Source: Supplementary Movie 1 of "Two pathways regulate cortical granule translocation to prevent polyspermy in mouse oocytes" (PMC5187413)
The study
Cortical granules are secretory vesicles whose contents, released at fertilization, modify the zona pellucida around the egg so that further sperm cannot enter. The authors film these granules in live mouse oocytes during meiotic maturation and test what governs their behaviour.

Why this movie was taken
It is the control recording, part of the basic description. Earlier work used fixed oocytes. One live control oocyte, isolated from the ovary and released into meiosis in culture, expresses GFP-Rab27a, used as a live marker for cortical granules (greyscale, single panel; bright spots are Rab27a-positive). Confocal imaging; according to the methods, images are maximum projections of typically three 0.65 µm sections, taken every 5 or 10 min. The printed clock is hh:mm, from -01:10 to 13:45; time zero is probably nuclear envelope breakdown, but the caption does not say so. No scale bar; the paper assumes an oocyte diameter of 75 µm.

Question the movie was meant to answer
How are Rab27a-positive spots distributed in the oocyte interior and at its edge, and does their number, brightness or arrangement change during meiotic maturation?

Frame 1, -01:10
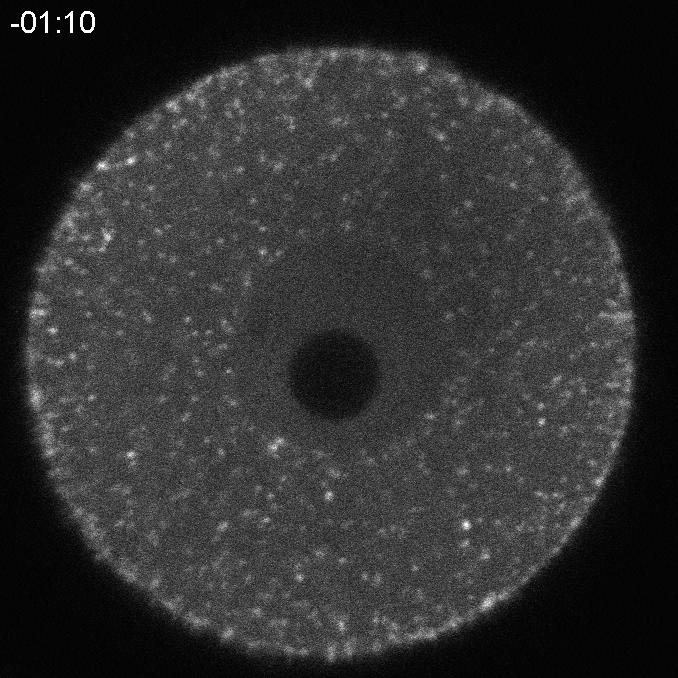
This fully grown mouse oocyte is still in prophase arrest or just leaving it, and it is already stocking its cortex with the vesicles it will need at fertilization. The germinal vesicle, its large nucleus, is intact: a central region without Rab27a spots encloses the sharply dark nucleolus, which excludes the diffuse GFP-Rab27a. That fits a time zero at nuclear envelope breakdown.

Rab27a is a small GTPase that, in its GTP-bound form, sits on secretory vesicle membranes and recruits effectors, including myosin motors and docking factors in other cells. Here the spots should report cortical granules, while the haze between them is probably unbound cytosolic protein. Granules are known to arise from Golgi-derived membrane and to wait beneath the plasma membrane until sperm-triggered calcium release makes them fuse, and their contents then modify the zona pellucida.

The granules now form two populations. Many crowd into a nearly continuous, uneven rim under the plasma membrane all around the cell, with no obvious granule-free sector; many others lie scattered through the cytoplasm up to the nucleus, some in brighter spots that may be clusters. The interior granules may be a reserve still in transit. The movie tests whether they reach the cortex, cluster or disappear as meiosis proceeds; one frame cannot show movement.

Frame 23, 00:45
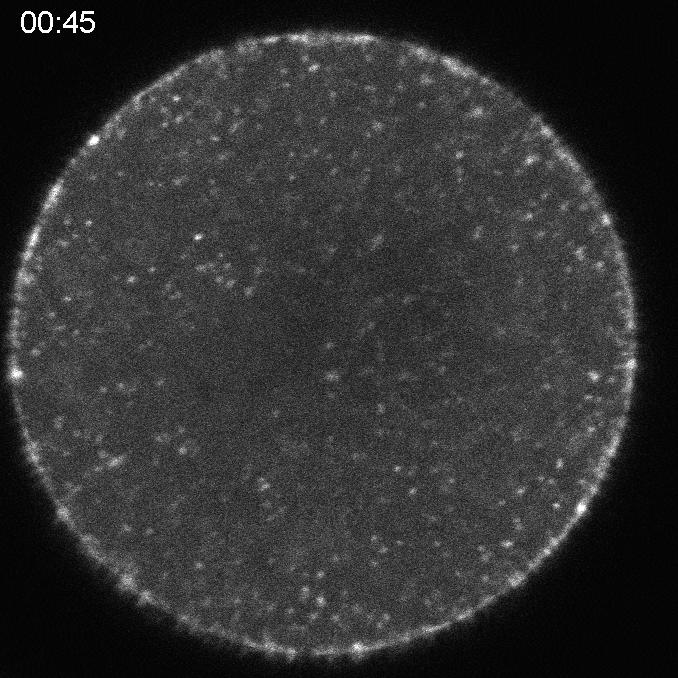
The oocyte has resumed meiosis and is dismantling its nucleus while its granules become more concentrated at the cortex. The nucleolus is distinct at -00:35, faint by -00:15 and gone by 00:00, and Rab27a spots then lie in the space the nucleus had occupied. This strongly supports time zero as envelope breakdown, which Cdk1 activation is known to trigger; losing that barrier lets cytoplasmic vesicles enter.

Over the same period, the ragged subcortical band gradually tightens into a thinner, more continuous rim, while the cytoplasm beneath holds fewer spots. Granules are probably moving outward and packing against the membrane. In mouse oocytes, Rab11 vesicles travel outward on cytoplasmic actin using myosin Vb [PMC5021521], and in melanocytes Rab27a recruits myosin Va through an effector, so a similar motor could act here. Individual granules cannot be followed between these frames, so some interior loss could instead reflect fusion, dimming or a shifted focal plane. Many interior granules remain, so the redistribution is incomplete.

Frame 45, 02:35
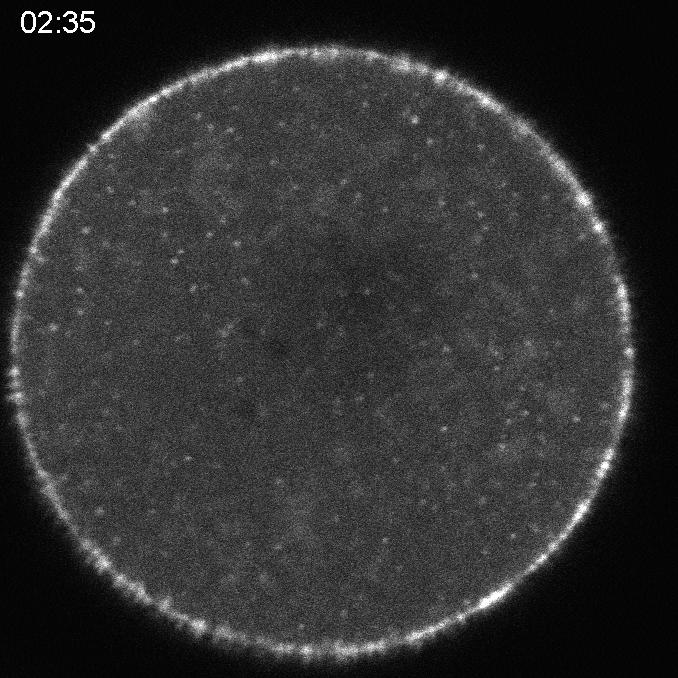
The oocyte completes most of its transfer of granules from cytoplasm to cortex as it proceeds into meiosis I. Interior Rab27a spots become fewer and fainter step by step, with no sudden loss: by about 01:50 the layer just beneath the rim holds less than half the spot density it had at -01:10, and the decline then levels off. The rim brightens by nearly half over the same period and fills in around the whole cell, then stays steady. This opposite change favours outward delivery over bleaching or general dimming, which would not brighten the cortex, and makes wholesale granule fusion less likely. New Rab27a recruitment at the cortex could also contribute, and the sampling is too sparse to follow single granules to the membrane.

The remaining spots are spread through the cell. A broad dim region near the centre was already present beside the intact nucleus at -01:10, so it cannot be a newly assembled spindle; it is probably the shadow of something lying out of focus. Several small dark patches beside it could be condensed chromosomes, which would exclude GFP-Rab27a, but nothing labels them. No cortical sector has lost its granules, which fits chromosomes still lying deep.

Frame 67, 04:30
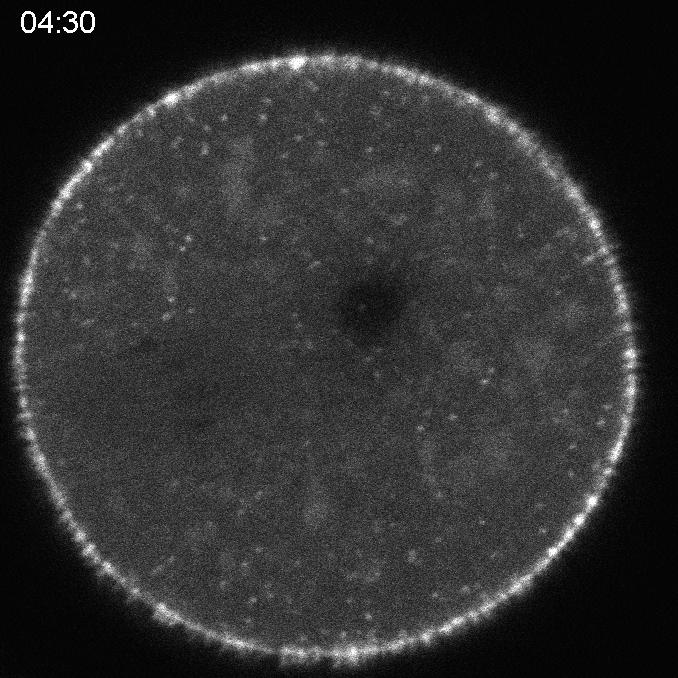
The oocyte is now holding its cortical granule layer while a spindle probably forms inside and starts to leave the centre. The Rab27a rim stays continuous and becomes more regularly beaded, and interior spots are at their sparsest, many now lying in the outer cytoplasm. A few short streaks point inward from the rim; these could be granules moving along tracks, but sections taken moments apart can also smear a moving granule, and their direction is unknown.

The small dark patches gather into a row by about 04:20, crossing a smooth, granule-poor zone. A row of chromosomes across a spindle that excludes vesicles would look like this, although neither is labelled. The patches lie about 27 µm from the nearest cortex around 03:30–03:55 and about 20 µm from it by 04:30. In mouse oocytes, the first spindle is known to form centrally and migrate along its long axis [PMC3690527], so this is probably early migration. No cortical sector has emptied yet.

A round body excluding GFP-Rab27a also sharpens near the centre by 03:55 and blurs again at 04:30 without moving sideways, probably because it drifts through the focal plane. It may be an oil droplet left by microinjection, or a vacuole.

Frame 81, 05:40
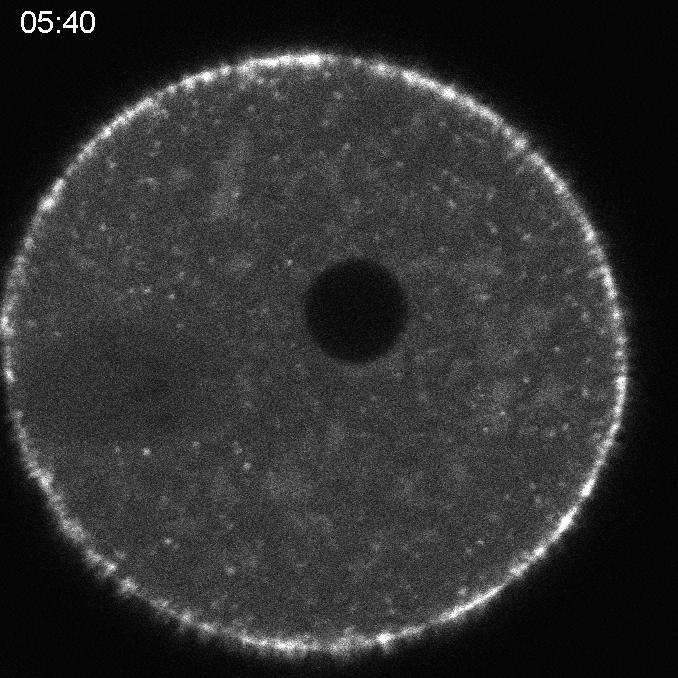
The oocyte is probably carrying its spindle toward one side while holding its cortical granule layer steady. The granule-poor zone is elongated, about 20 µm long, and points at the nearest cortex, with the row of dark patches, perhaps chromosomes, crossing it. Between 04:30 and 05:40 its near end goes from about 8 to 4 µm from the membrane and its centre from about 20 to 16 µm. The round body moves little, so sideways drift of the whole cell does not explain this, although a tilting spindle could add to it. In other work, formin-2 and Spire actin drives this migration along the spindle's long axis [PMC3690527]; neither spindle nor actin is labelled here.

The Rab27a rim remains continuous, including next to the zone, with only local changes in brightness. Interior spots stop declining and become slightly more frequent beneath the rim. Their arrangement differs from one frame to the next, so these granules are probably mobile, or drift in and out of the thin imaged slab. Sharper focus could explain part of this small rise, because the round body also sharpens, to roughly 12 µm across. Its earlier blurring makes refocusing likelier than growth.

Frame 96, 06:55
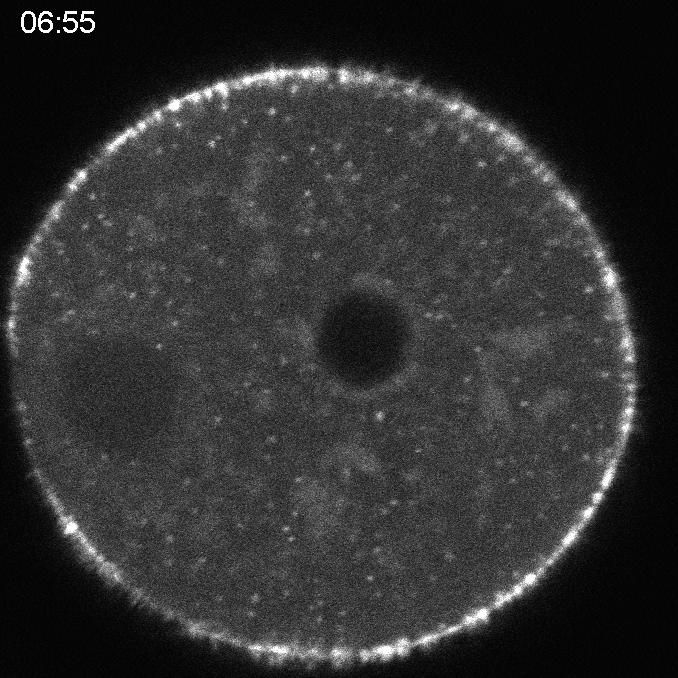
The oocyte begins to lose granules from the cortex nearest its presumed spindle. The Rab27a rim there starts to thin around 06:00 and dims gradually until it is about half as bright as the rim elsewhere by 06:50. By 06:55 only a few isolated spots remain along roughly 16 µm, while the rim beyond stays bright and beaded. In mouse oocytes, chromosomes near the cortex are known to remodel it at a distance through Ran-GTP, producing an actin cap [PMC3690527], and granule-free domains are known to form over the spindle [PMC3228701]; this is probably the start of one.

The zone changes from an elongated region pointing at the cortex into a compact round one about 14 µm across, and by 06:40 its dark patches are scattered across it rather than lined up in a row. A spindle turning so that it is seen end-on would do this, bringing its axis closer to parallel with the membrane. Its centre also comes nearer, from about 16 to 12.5 µm. A shifting focal plane contributes at the end, when the round body looks smaller and blurrier.

Interior spots stay numerous and are, if anything, slightly more frequent than at 05:40, so outward delivery is not draining this pool.

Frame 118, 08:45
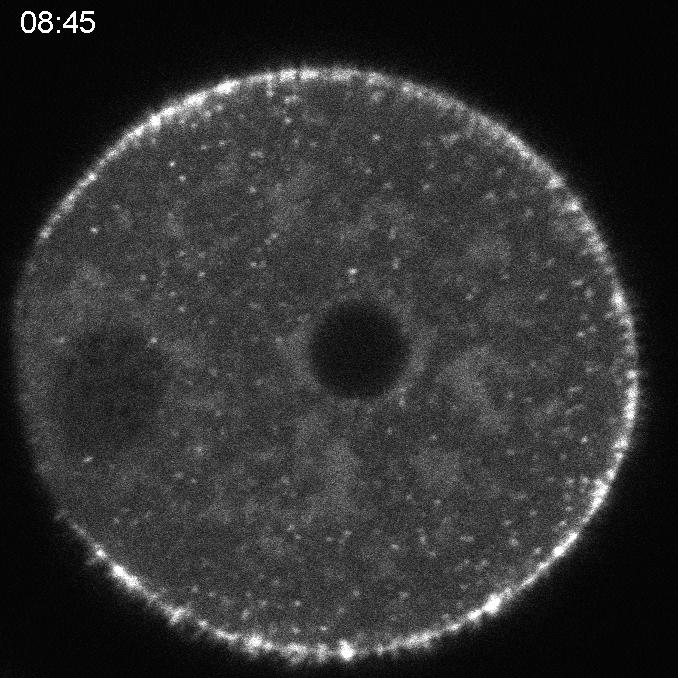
The oocyte is polarizing: the cortex beside the presumed spindle is losing its granules. The sparse rim there empties and both its borders retreat, one about twice as far as the other, until the gap spans roughly a sixth of the circumference by 08:45. The zone itself almost vanishes from 07:25 to 07:45 as the round body blurs, so the plane had shifted, yet the gap stays open throughout; refocusing cannot explain it.

When the zone returns, many dark patches, perhaps chromosomes, are spread across it, as in an end-on view. Its near edge now lies about 3.5 µm from the membrane, compared with about 6 µm at 06:55, and its centre has also come slightly closer. Close approach strengthens the case for a chromatin signal, probably Ran-GTP, remodelling the cortex.

Granules could be displaced sideways or lost by exocytosis. Beyond the faster border, bright stretches of rim slide away from the gap at roughly 4 µm per hour, which favours displacement, though no granule can be followed. In mice, redistribution is also thought to be the main cause of this first domain [PMC3228701]. Interior spots become more frequent beneath the intact rim from about 08:15, while staying sparse under the gap. No polar body has formed.

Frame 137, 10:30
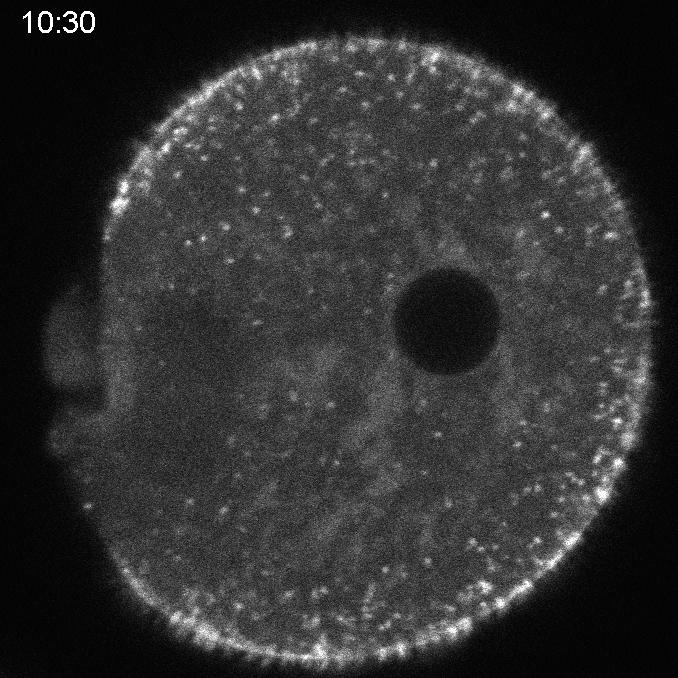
The oocyte appears to have begun extruding its first polar body through the granule-free cortex, although separation is not yet visible. Until 10:25 it stays round while the gap widens to nearly 30% of the circumference, mainly because one border retreats about 25 µm. The presumed spindle slides about 9 µm along the cortex toward that border and lengthens parallel to the membrane, from about 15 to 19 µm by 10:15, so the cleared domain probably follows the chromosomes. Granules are dense at the border, which again favours displacement, though local exocytosis remains possible.

By 10:30 the cleared side has flattened, the gap has narrowed to about 46 µm, and two weakly fluorescent lobes almost without Rab27a spots project from it, probably parts of one irregular outgrowth or blebs driven by actomyosin contraction. The dark zone shows two parts about 12 µm apart. Anaphase probably began, but chromosome separation cannot be seen. The round body jumps and sharpens in the same interval, so the cell has also turned and this is a different section.

Throughout, interior spots multiply, most strongly beneath the intact rim, which becomes less compact after about 09:30. This rise predates the shape change and persists as the round body comes in and out of focus, so granules may be detaching inward or new ones accumulating.

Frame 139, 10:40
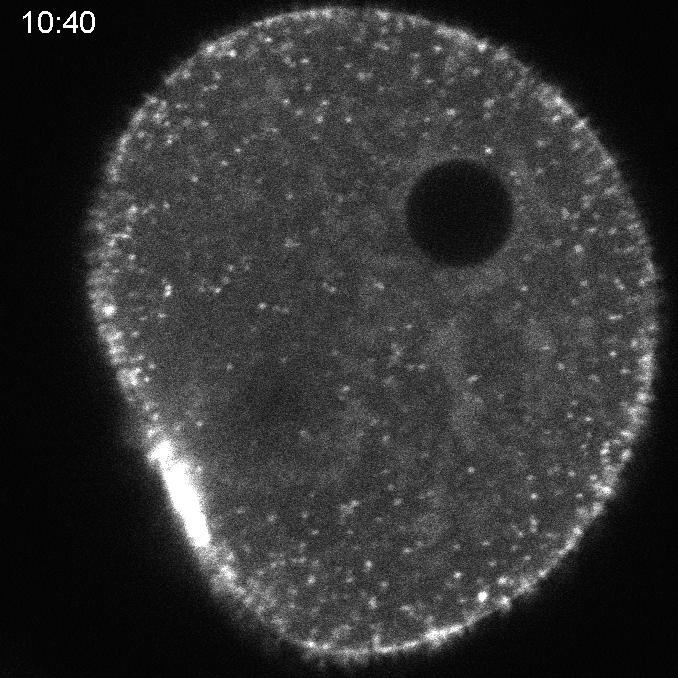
The oocyte is probably drawing its cortex inward at the polar body site, bringing Rab27a-bearing material into what was granule-free membrane. The gap's borders close in by 10:35, narrowing it to roughly 30 µm. By 10:40 granules line the flattened side, where a roughly 15 µm stretch of Rab27a signal has become intensely bright, while the rest of the rim has no comparable rise. Actomyosin contraction, known to drive polar body cytokinesis, could sweep border granules together this fast. Recruitment of Rab27a to furrow membrane or delivery of other Rab27a vesicles could add to it.

The whole cell also turns: the round body and the division site swing the same way around the cell, the body by about 15° every five minutes. This section may therefore cut along the furrow's granule-rich edge. That could explain the gap's disappearance, but less easily a patch so much brighter than either border. Its saturation prevents counting granules.

The two lobes have changed shape by 10:35 and leave only faint haze by 10:40, so they may have been blebs, or the outgrowth may have left the plane. The dark spindle region is sharp again at 10:35, about 14 µm across, then fades by 10:40, leaving chromosome separation unseen.

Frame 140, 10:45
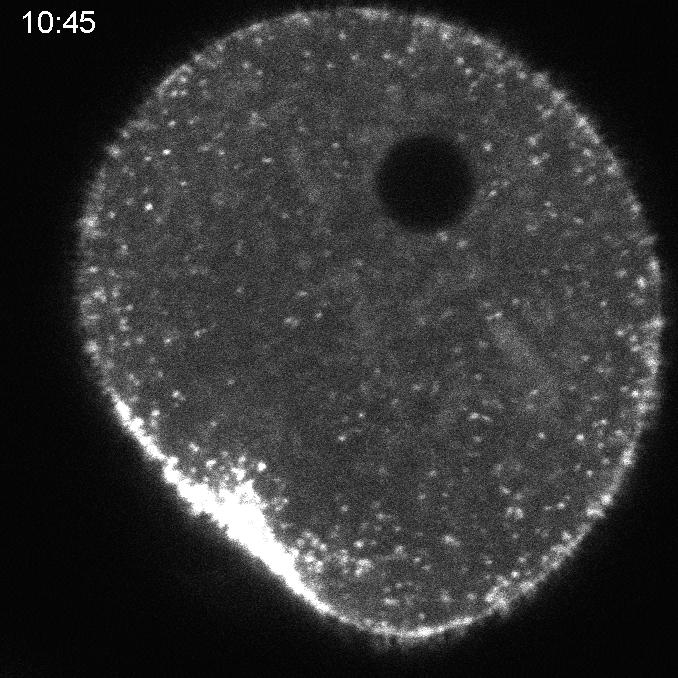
The oocyte is massing Rab27a-positive material along its presumed polar body site. Within five minutes the bright stretch grows from about 15 to nearly 40 µm and thickens into a wedge reaching up to 10 µm into the cytoplasm. Separate bright spots crowd its inner edge and the cytoplasm beside it, where few lay before. This favours gathered vesicles over Rab27a recruitment to furrow membrane alone, although the core is saturated and its granules cannot be counted. Contraction probably sweeps granules together and pushes some inward as the cortex folds. Newly delivered vesicles could also contribute, as the rest of the rim keeps its beaded layer without clear, general depletion.

The oocyte has also shifted or turned, as the displaced round body shows, so the plane may now graze more of a granule-rich furrow, exaggerating the spread. Neither a separate polar body nor divided chromosomes are visible here, so cytokinesis remains an inference.

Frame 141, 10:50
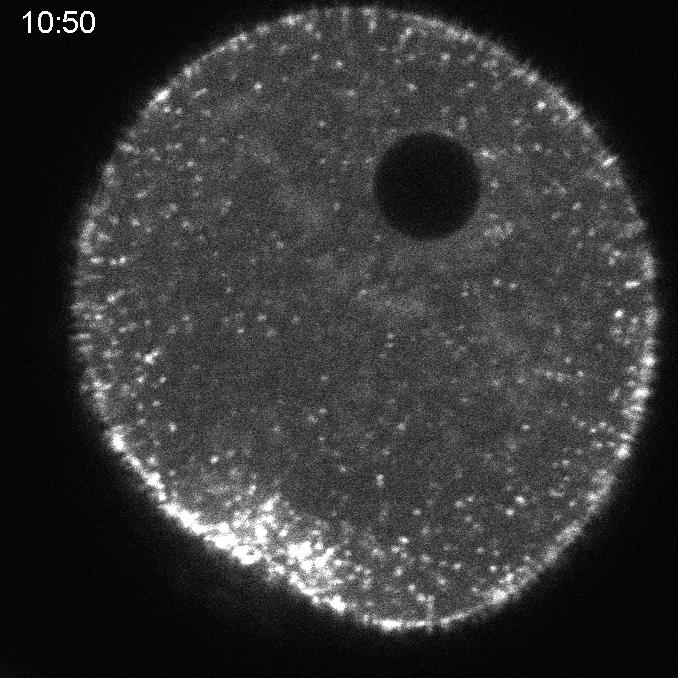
The oocyte is loosening the mass of granules at its presumed polar body site. The saturated wedge of 10:45 breaks up within five minutes into separate Rab27a spots and small clumps, scattered up to about 10 µm beneath a thinner, uneven rim. This supports the earlier reading that vesicles, rather than labelled furrow membrane alone, made much of the signal.

The straight flank also bows outward and the cell becomes rounder, so cortical contraction is probably easing and the packed granules are spreading into the cytoplasm. The fall in intensity need not mean dispersal alone: some granules could have fused with the membrane, or the plane may have left the densest part of the furrow. The round body stays in place and looks only slightly larger, so any refocusing was probably modest, but a tilted furrow could still change much.

No separate polar body is visible, so completed cytokinesis remains unproven. Elsewhere the beaded rim and scattered interior granules persist.

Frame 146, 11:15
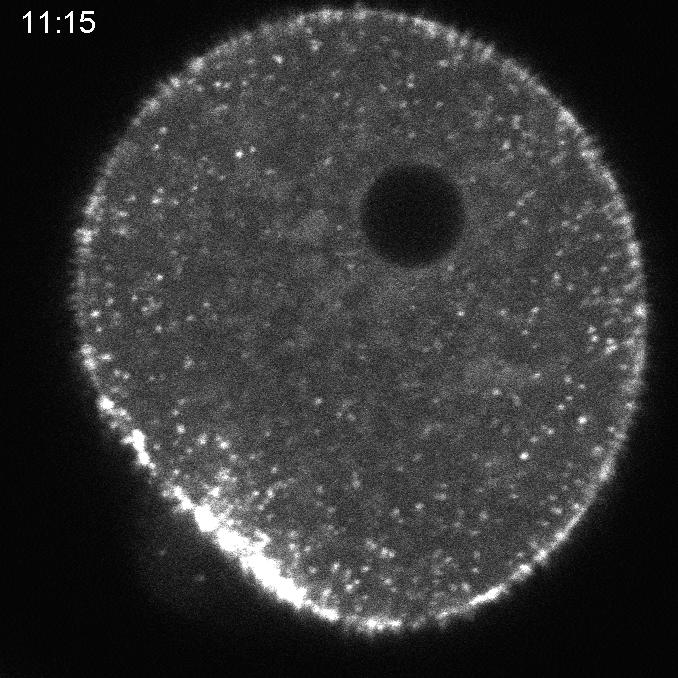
The oocyte has probably pushed out its first polar body while keeping most of the granules on its own side. From 10:55 a faint body with a few Rab27a spots recurs just outside the bright cortex, looking about 15 µm across by 11:10. That size and place fit a polar body, which would inherit few granules because it forms from cleared cortex. It is probably mostly out of the imaged plane, since its haze is so weak; neither its chromosomes nor a severed bridge can be seen.

The loosening at 10:50 lasted only one frame: by 10:55 granules are again massed into a saturated band along the flattened flank. Full recovery within five minutes makes a large loss by fusion unlikely then, and fits a furrow tilting through the plane. The band then thins slightly but persists, with loose spots beneath it. Cortical contraction around the furrow could hold them there. Some slower loss remains possible, because in mouse oocytes granules are known to be released in the cleavage furrow during polar body extrusion [PMC3228701]. No new granule-free domain has opened, and the rim elsewhere is unchanged.

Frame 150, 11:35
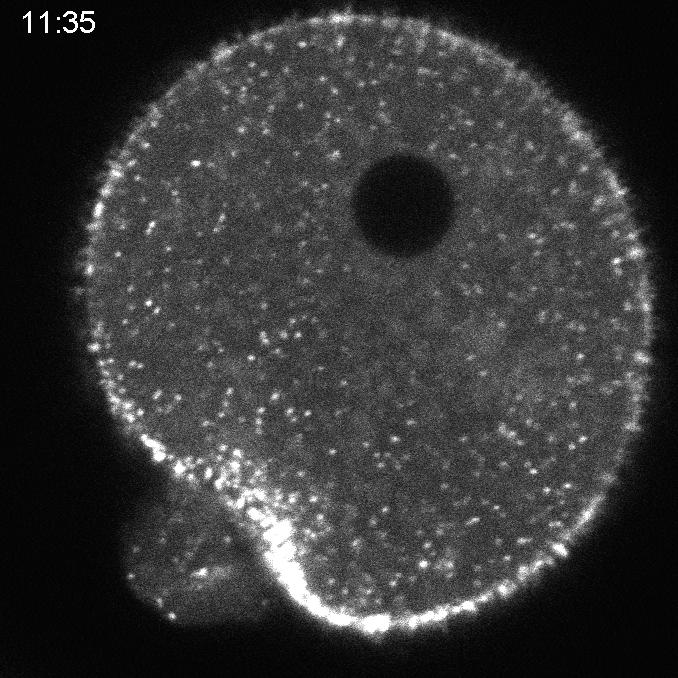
The oocyte has extruded its first polar body and passed few granules into it. By 11:35 the body stands out as a roughly 20 µm cell against the former granule-free cortex, with cytosolic haze, scattered Rab27a spots, a brighter central clump and no beaded rim. That fits formation from cleared cortex, and would help preserve the egg's capacity to modify the zona. It does not show that the egg lost none: other work reports that mouse granule numbers fall from about 7,400 to 4,100 around polar body extrusion, with release confined to the cleavage furrow [PMC3228701], and nothing here reports secretion. The body brightens at 11:25, fades at 11:30 and returns, so it is probably rocking through the imaged plane rather than growing; this supports my view that it was mostly out of plane.

The oocyte's flank indents alongside it at 11:25 and 11:35, but is straighter between, so steady furrow ingression cannot be claimed. Its granule band loosens unevenly: separate spots replace the saturated signal along one part and spread several micrometres inward, while the other part stays packed. Easing contraction may be freeing granules, though furrow release or a changing plane could contribute. Bridge severing remains unseen, and no new granule-free domain has opened.

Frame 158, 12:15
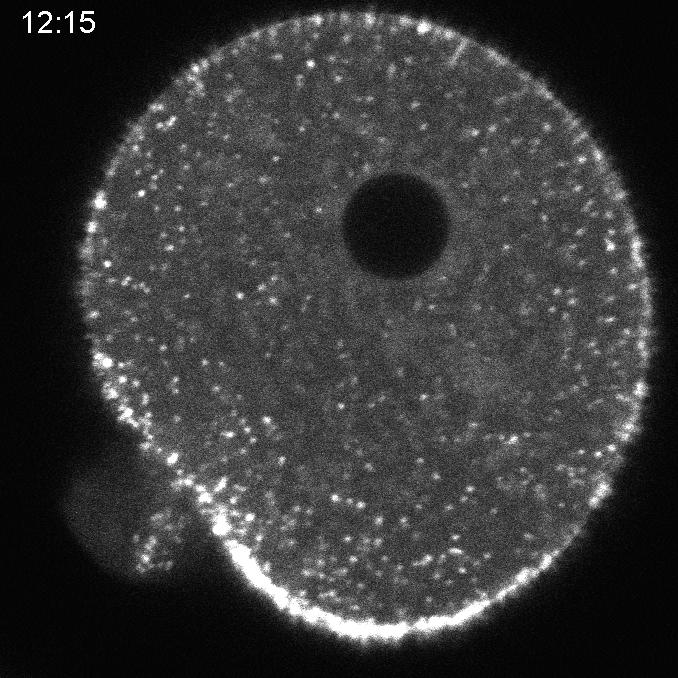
The oocyte is relaxing and rounding up after extruding its polar body, and the granules massed at the division site are redistributing. The indentation seen at 11:40 flattens by 11:55 and the flank stays straight to slightly convex, so furrow contraction has probably eased. Over the same period the deep granule cluster next to the polar body gradually thins to a loose line of Rab27a spots. The saturated band now runs along the neighbouring cortex, lengthening from roughly 20 to nearly 40 µm. Granules may be spreading sideways beneath the membrane, with some released inward to the many spots there. Spreading of the visible cluster cannot be the whole story, however, because the total saturated area more than doubles between 11:55 and 12:15. Granules must be joining this band from elsewhere, or a small roll of the cell is bringing a denser part of the layer into the section.

The polar body's few spots gather from 11:55 into a compact group on one side, leaving the rest smooth haze. This could be internal clustering or a change in the part imaged.

No granule-free domain marks a second meiotic spindle; it may lie outside this plane. Elsewhere the rim and interior granules persist.

